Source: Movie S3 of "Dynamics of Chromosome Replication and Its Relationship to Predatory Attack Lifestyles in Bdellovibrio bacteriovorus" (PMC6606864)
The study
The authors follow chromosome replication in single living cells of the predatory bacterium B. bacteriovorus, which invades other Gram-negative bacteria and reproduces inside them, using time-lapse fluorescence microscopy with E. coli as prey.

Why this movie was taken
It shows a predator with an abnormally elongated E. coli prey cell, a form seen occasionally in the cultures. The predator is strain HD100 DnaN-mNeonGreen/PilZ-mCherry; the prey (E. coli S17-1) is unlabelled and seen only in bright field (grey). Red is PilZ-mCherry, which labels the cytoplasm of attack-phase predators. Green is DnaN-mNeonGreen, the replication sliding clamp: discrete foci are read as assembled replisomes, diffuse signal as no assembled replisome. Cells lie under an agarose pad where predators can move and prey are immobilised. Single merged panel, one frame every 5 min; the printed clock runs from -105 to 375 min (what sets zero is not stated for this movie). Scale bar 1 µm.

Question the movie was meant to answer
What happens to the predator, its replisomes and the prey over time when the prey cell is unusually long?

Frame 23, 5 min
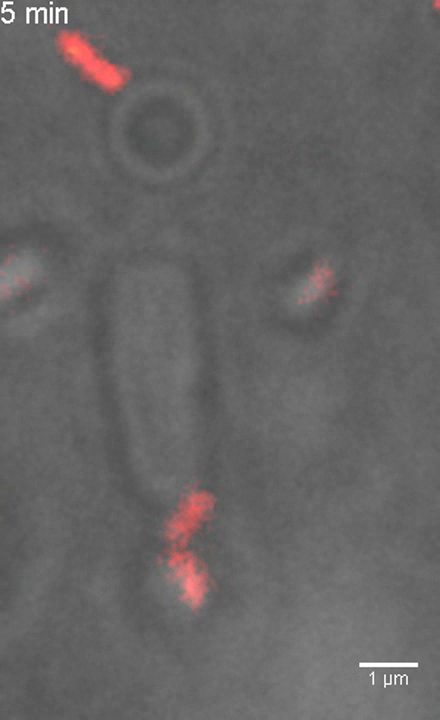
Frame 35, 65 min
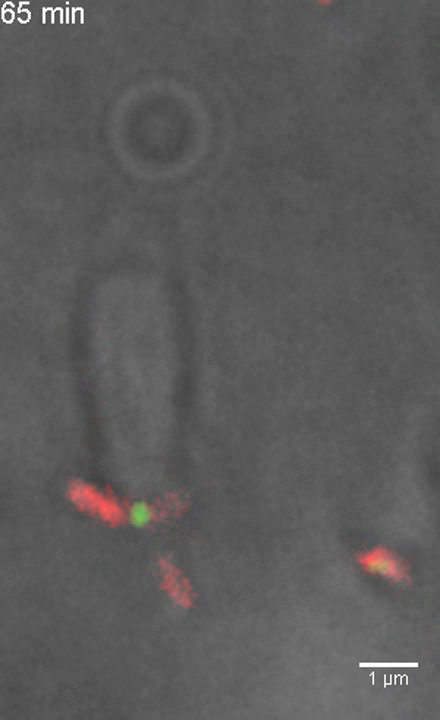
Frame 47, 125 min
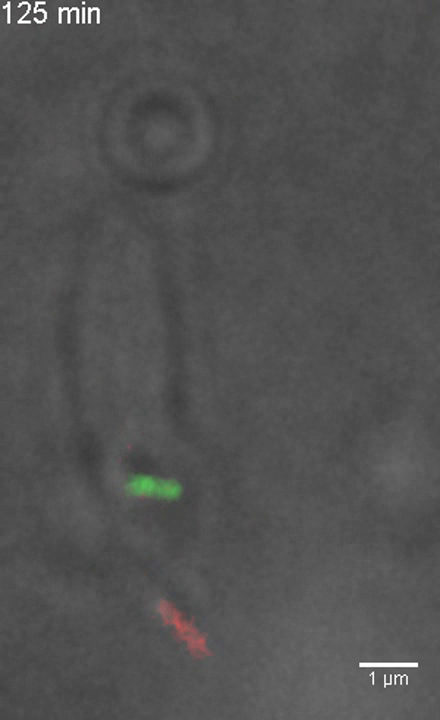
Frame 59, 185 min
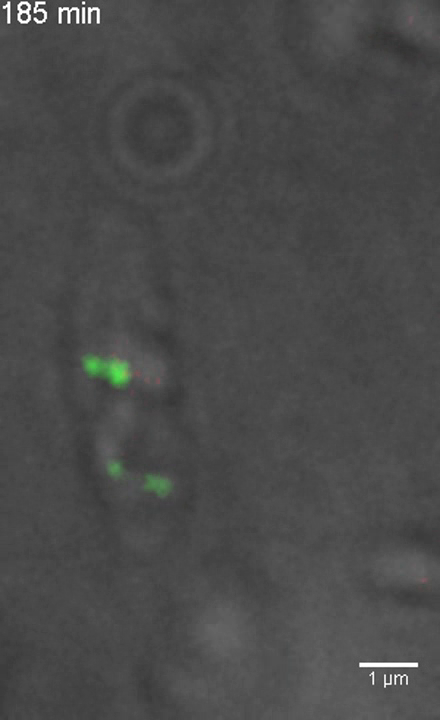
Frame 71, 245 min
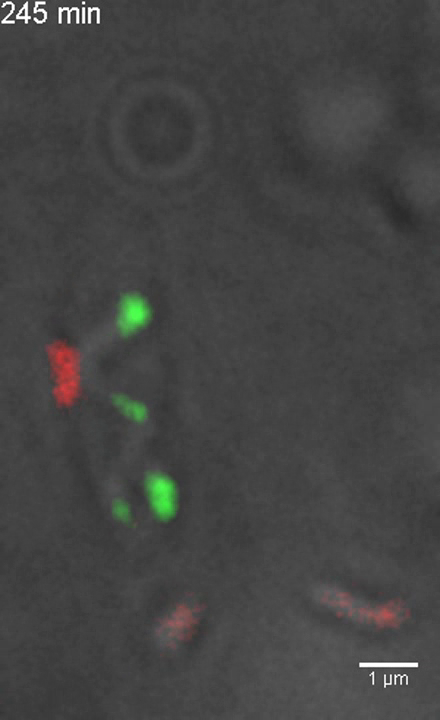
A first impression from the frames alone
The compacted prey body abruptly lengthens and loses contrast late in infection. The prey keeps a stout, blunt outline for more than two hours. By 120-125 min its upper boundary moves outward by about 1 µm and the body looks less distinct. The longer outline persists at 140-155 min, after the neighbouring ring-like body looks normal again, so a focus shift alone is a poor explanation. A sudden step after a long plateau could mark failure of the prey inner membrane, with contents filling the wider envelope, or osmotic swelling as polymers are digested. The DnaN band turns crosswise and the filament starts its visible lengthening at about the same time.

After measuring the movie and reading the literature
Sharp inner edge of invaded prey suddenly vanishes
In one unusually long E. coli being eaten from within, the sharp flat end of its shrunken inner body vanishes within one 5-minute frame, and the visible outline jumps about 1 µm to the end of an outer shell that was already there; a smaller loss of edge is seen in one ordinary prey cell but not in a third.

Bdellovibrio grows between the prey wall and the prey inner membrane, so an invaded cell can show two outlines: the outer envelope and the prey protoplast within. No membrane or compartment marker was filmed, so what follows is about optical edges; their cause is untested.

In averaged frames the blunt body ends in a flat dark line, while the side walls, clearest on the right, run on past it. Its end stays at 265-279 px from frame 21 to 45, then the best-fitting edge jumps to 212 px in frame 46: 1.07 µm in one 5-min interval, persisting to frame 63 with one outlier. The old edge's contrast falls from 0.097 to about 0.015. Wall spacing and fringe depth do not change. A nearby ring is disturbed in frames 44-47, just when the step happens, but is normal again from frame 49. The step is real and not a lasting focus change. The dimming is mostly a separate event, half an hour earlier.

Abrupt loss of an inner edge was found in 2 of 3 assessable infections. In Movie S2, an ordinary prey, the edge away from the predator holds at about 8 px and vanishes between 120 and 125 min, leaving a faint rim further out. Movie S4's first prey, a failed infection, shows none; Movie S1 ends too early.

The best reading is that the retracted protoplast loses its free edge inside an envelope that was already longer. That prey material then fills the whole envelope is not shown. The zone beside the old edge brightens, but the far zone does not clearly do so, and in Movie S2 the body does not dim at the step. Membrane failure is possible, and the strong edge one frame earlier fits poorly with slow digestion. Re-expansion of an intact protoplast is about as likely, and reviews hold that the inner membrane stays intact while small pools equilibrate. Swelling of the whole envelope is unlikely.

The passages read of the paper do not report the event. Fig. S4, which shows this cell, skips from 30 to 230 min and draws almost the same outline height throughout. Nine searches found no timed single-cell loss of the protoplast edge, though older primary papers could not be checked.

The step falls near the second replisome focus and visible filament extension, but two cells with different delays give no basis for a link. Separate prey cytoplasmic and periplasmic markers would decide between mixing and re-expansion.

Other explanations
(a) Re-expansion of an intact protoplast, about 30%. For: same outline, and an intact inner membrane is the published view. Against: full expansion within 5 min after a plateau of about 2 h, and the far zone does not clearly brighten.
(b) Gradual digestion until the edge drops below visibility, about 8%. For: the body was already dimming at frames 37-40. Against: the edge still had 0.09 contrast one frame before it was lost.
(c) True lengthening of the whole envelope, about 7%. For: the visible outline does lengthen, and the left wall is not resolved early. Against: the right wall pre-exists beyond the old end and width is constant.
(d) Focus artefact, about 5%. For: the ring is disturbed during frames 44-47, exactly when the step occurs, and the ring's outer fringe is near the new tip. Against: the ring recovers by frame 49 and the change persists to frame 63; wall fringes are unchanged.

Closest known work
NEAREST: PMC10482364 (passages opened), a review: host inner membrane remains intact during predation, but cytoplasmic and periplasmic pools equilibrate to some degree (citing Cover et al. 1984). Same compartments; no timed single-cell event. What is left as new is only the abrupt, timed loss of the inner edge in individual prey during predator growth. 
PMC13689555 (passages opened): review, same view that the prey cytoplasmic membrane is kept intact. 
PMC4876506 (passages opened): fluorescent prey compartments followed in predation, and membrane vesicles left afterwards; no sudden mid-cycle change in the passages read. 
PMC10294633 (passages opened): similar replisome movies in other prey, bdelloplast size against prey size; no such step in the passages read. 
PMC10225642 (passages opened) and PMC12546842 (passages opened): review of the cycle, and exit after septation; no such step. PMC6985089 (opened): no match for the membrane terms. 
Not opened, because not returned by the searches: the primary permeability papers and the cryo-ET study of the cycle.

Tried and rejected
Full refilling of the envelope as something shown: withdrawn, because the far zone does not clearly brighten. Mean brightness of the gap as a step measure: noisy and disturbed by a passing cell in frames 48-51. Conserved-mass test (area-mean contrast 0.037±0.007 in frames 38-44, 0.038±0.006 in 53-60): uninformative, since bright-field contrast is not dry mass and the predator itself grows. Left wall before frame 29: at null level. Envelope widening: none. Movie S4: no step seen, by eye and kymograph only, at far lower resolution. Movie S2 edge finder returns once to 8 px in frame 33, at very low contrast (0.987), and to 7 px in frame 52 when the filament fills the prey.

